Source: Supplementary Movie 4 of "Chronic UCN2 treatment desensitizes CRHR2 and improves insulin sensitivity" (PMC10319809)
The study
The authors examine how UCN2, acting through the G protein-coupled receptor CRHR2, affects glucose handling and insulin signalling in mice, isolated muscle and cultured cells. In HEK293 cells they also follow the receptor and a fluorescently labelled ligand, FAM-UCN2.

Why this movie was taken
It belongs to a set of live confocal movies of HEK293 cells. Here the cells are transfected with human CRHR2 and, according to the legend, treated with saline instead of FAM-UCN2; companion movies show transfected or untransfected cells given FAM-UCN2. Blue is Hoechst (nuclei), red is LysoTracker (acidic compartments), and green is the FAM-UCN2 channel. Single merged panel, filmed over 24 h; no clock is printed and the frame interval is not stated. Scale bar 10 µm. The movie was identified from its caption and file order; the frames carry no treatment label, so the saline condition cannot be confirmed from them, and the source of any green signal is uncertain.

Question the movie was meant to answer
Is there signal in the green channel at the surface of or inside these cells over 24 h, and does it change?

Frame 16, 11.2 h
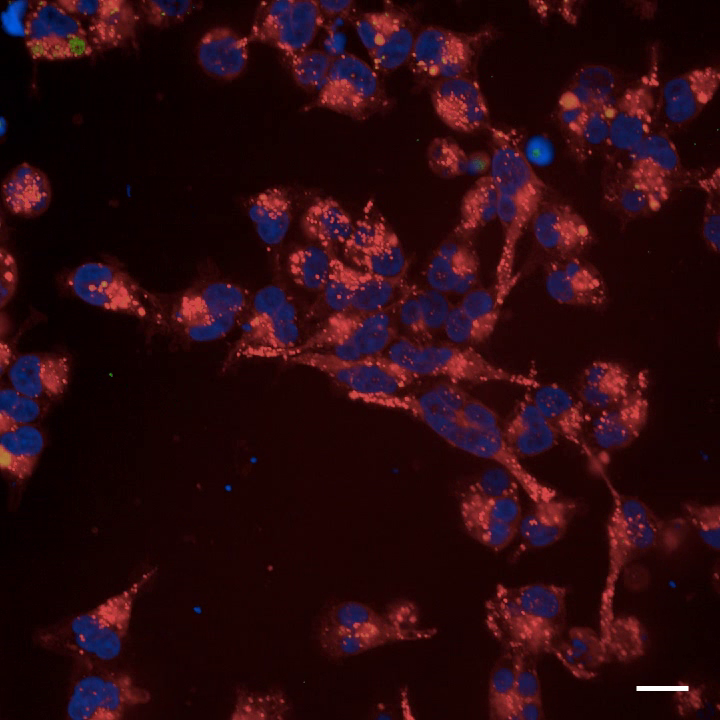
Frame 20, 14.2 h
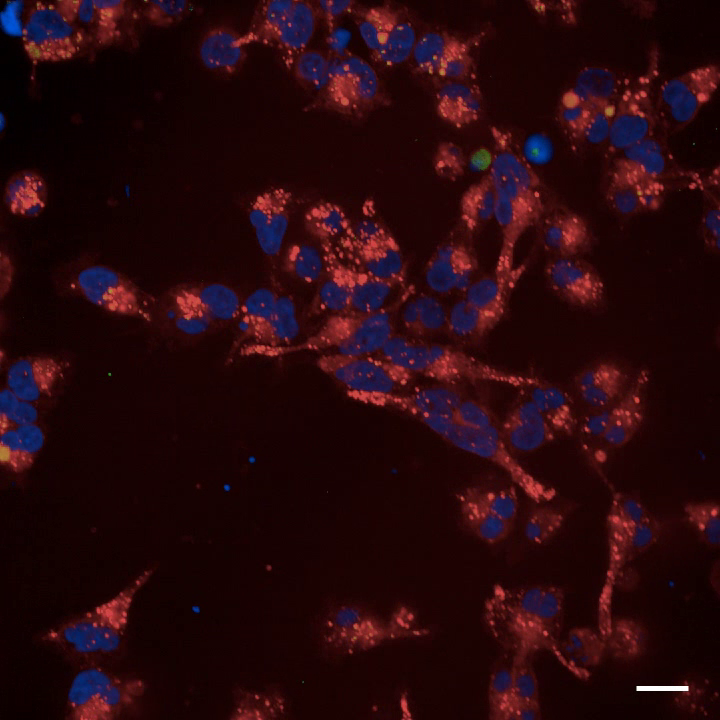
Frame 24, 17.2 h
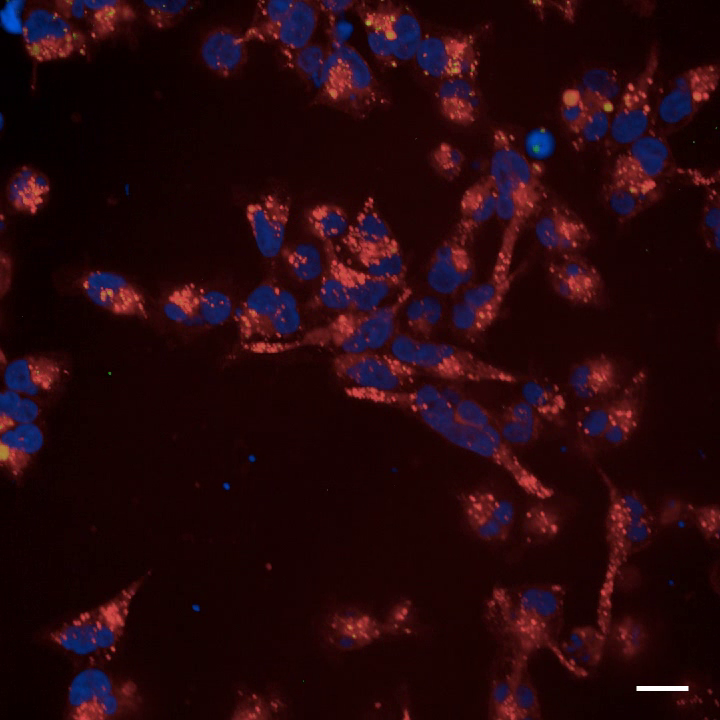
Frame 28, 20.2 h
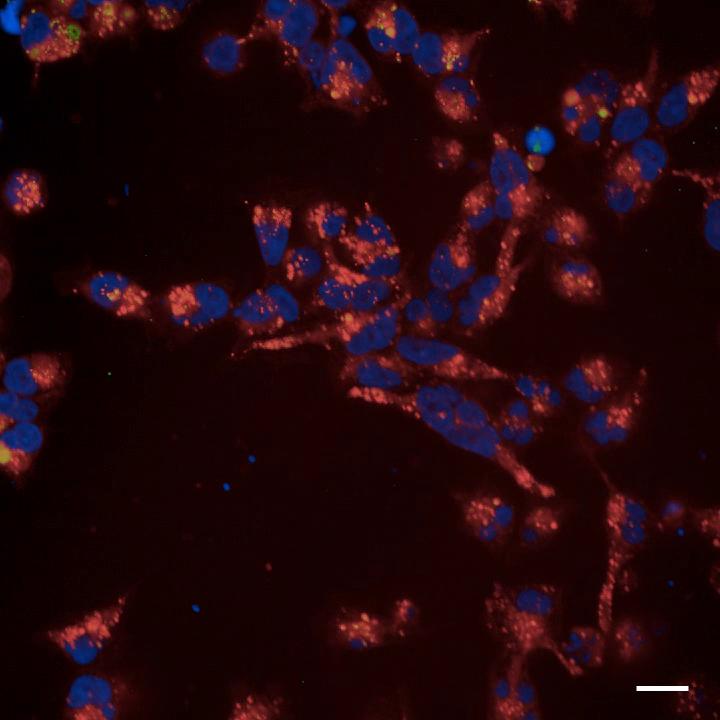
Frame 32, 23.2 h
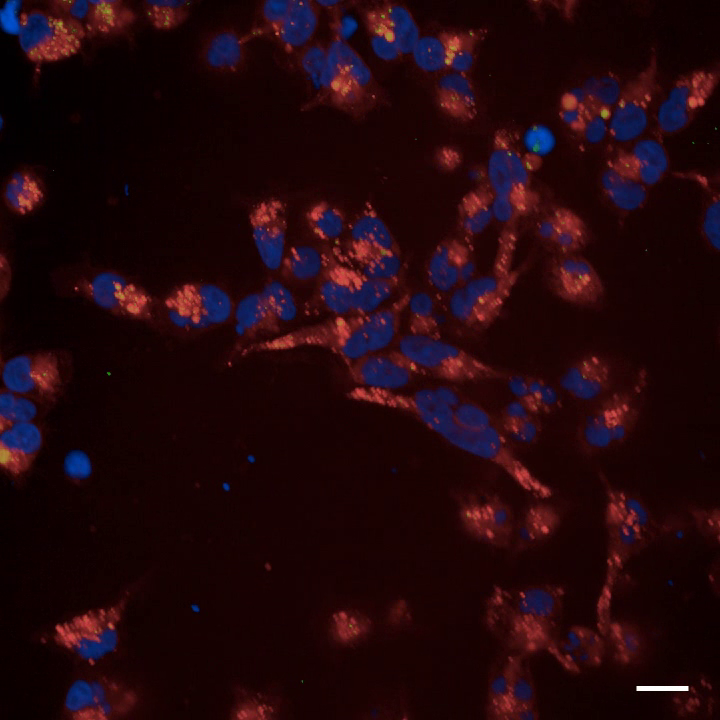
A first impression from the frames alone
FAM-channel signal builds up in acidic vesicles although no labelled ligand should be present. Seen: isolated FAM-channel spots on LysoTracker vesicles become many by about 19 to 24 h, no surface rim ever precedes them, and total LysoTracker signal falls over the same period. Established: LysoTracker Red has been reported to photoconvert, and lysosomes can accumulate autofluorescent residue. Inference: the cells may make a ligand-like endpoint (FAM-channel plus LysoTracker puncta) from dye chemistry or lysosomal stress alone, which would affect how the companion movies are read. The late rise, rather than a steady one, hints at a threshold such as saturated degradation.

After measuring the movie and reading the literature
Ligand-free cells slowly gain green lysosome spots
In one control movie said to contain no labelled hormone, a minority of the cells' acidic vesicles (about 2 in 100 at the start, about 12 in 100 at 20-22 hours) turn green, for a reason that the movie cannot show.

First, what is missing. There is one saline movie, its frames carry no treatment label, and no spectra, no-dye well or unmerged channels exist. The cause of what follows is untested.

A cell that takes up a labelled hormone through its receptor should light up first at the surface, then in its lysosomes. Movie 4, by its legend given only saline, shows the second step alone. After red and blue leakage into the green byte was removed, green LysoTracker vesicles rose from 19 of 1182 at the start to 39 of 1112 at 8 h and 86 of 689 at 20 h, then 53 of 600 at 23 h and 79 of 736 at 24 h. Shifting the green image explained at most 2.6%. Equally red, equally sharp vesicles rose from 1.2% to 15.2%, so fading red or focus does not produce it. Nuclear territories with at least one green vesicle went from 5 of 57 at 2 h to 33 of 51 at 22 h, then 21 of 45 at 23 h. The title's "builds up" therefore holds for a minority of vesicles, until about 20-22 h. A late threshold is not supported.

The edge of the cells stayed dark, where the same measure found a strong rim in Movie 1. Receptor-free cells given ligand also gained green vesicles, from 16 of 2116 to 144 of 1748, though ligand was present there. With receptor and ligand, green covers 20-23% of cell interior, against 3.5% in saline and 2.8% without receptor. If display settings match, which is unknown, receptor-dependent uptake stands. The paper's sentence that saline cells showed no internalised FAM signal is too strong for this movie. Fig. 4F has no saline panel, and Supplementary Fig. 3 is dose-response only.

Two causes remain close. Residue fits a clustered minority of vesicles. Dye conversion fits the loss of red: in Movie 3 the 8 of 75 tracked vesicles that turned green lost more red than the others. In the main movie only 11 of 421 tracks were complete, with one gainer, so the test fails there. The Methods name LysoTracker Deep Red, not the LysoTracker Red cited by the first reader. Hoechst, transfection debris and stray ligand are less likely but not excluded.

Dye photoblueing, Hoechst conversion and lysosomal autofluorescence are known sources of false signal. This is a further instance, with one practical lesson: late green in lysosomes needs a counted ligand-free control, while the early rim is the better sign of binding.

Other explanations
The first two rivals and the Hoechst and debris options are the parts of the 78% above; the rest is stray ligand about 10%, display or focus about 7%, other 5%.

1. LysoTracker photoconversion (30%). For: red falls as green rises; green excess follows red brightness, rho 0.62-0.68 (residual leak may add); in Movie 3, 8 of 75 fully tracked large vesicles gained green and these lost more red (end/start 0.84) than the others (0.93, p = 0.02; 0.95 in 17 others matched for starting red). Against: at matched red most vesicles do not turn green. In the main movie the test has no power: 11 of 421 tracks complete, 1 gainer, 1 loser. Methods name LysoTracker Deep Red, 633 nm, not LysoTracker Red, but for a fixed-cell protocol.

2. Autofluorescent residue (35%). For: a minority of vesicles, clustered by area (over-dispersion 1.6-2.0, p <= 0.01). Against: no spectra; Movie 3 tracks favour rival 1.

3. Hoechst in acidic vesicles (5%). For: green shift after UV or at low pH; green vesicles have higher raw blue, and matched blue excess was significant in Movie 3 at 20 h (p = 0.02) and Movie 1 at 12 h (p = 0.004). Against: not significant in the main movie at three times (p = 0.06-0.70).

4. Transfection debris (8%). For: matched-red fraction 20% here, 11% in untransfected cells at 24 h. Against: untransfected cells also show it.

5. Stray or mislabelled FAM-UCN2 (10%). For: no treatment label in frames. Against: no rim, no haze.

6. Display leak, gain, focus (7%). For: settings unknown, noisy last frame. Against: matching and null; the top-left clump went 128 to 36 to 70 (p99), not a steady gain increase.

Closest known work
Nearest opened: PMC11543600 (passages). Same: confocal light turns far-red dyes into blue-shifted species, a false signal in another channel. Differs: other dyes on glass or bilayers, and products 20-100 times dimmer on 488 nm excitation than usual green/orange dyes.

PMC10624656 (passages opened). Same: lysosomal autofluorescence under 488 nm mimics engulfed material. Differs: fixed mouse brain, over months.

PMC6392149 (passages opened). Same: false green from Hoechst. Differs: nuclear laser-damage sites.

Freundt et al. 2007, Cell Research, "Photoconversion of Lysotracker Red to a green fluorescent molecule": not opened; seen as reference 7 of PMC11543600. Closest in topic, but a different LysoTracker.

What is left as new: a counted, hour-by-hour rise in one ligand-free control of a FAM-peptide uptake assay in HEK293 cells. Eight searches of titles and abstracts found no such report.

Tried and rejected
Raw G-byte images were rejected as evidence because red and blue leak into G. A check gave no output and was rerun as a check. A late threshold was not supported by fits. My earlier lean to autofluorescence, drawn from one tracked vesicle that kept its red, was withdrawn: tracking more vesicles gave no power in the main movie and pointed the other way in Movie 3. A fixed green speck and the left-edge body were tried as gain references, but my windows missed them. Eight literature searches found no LysoTracker Deep Red conversion.

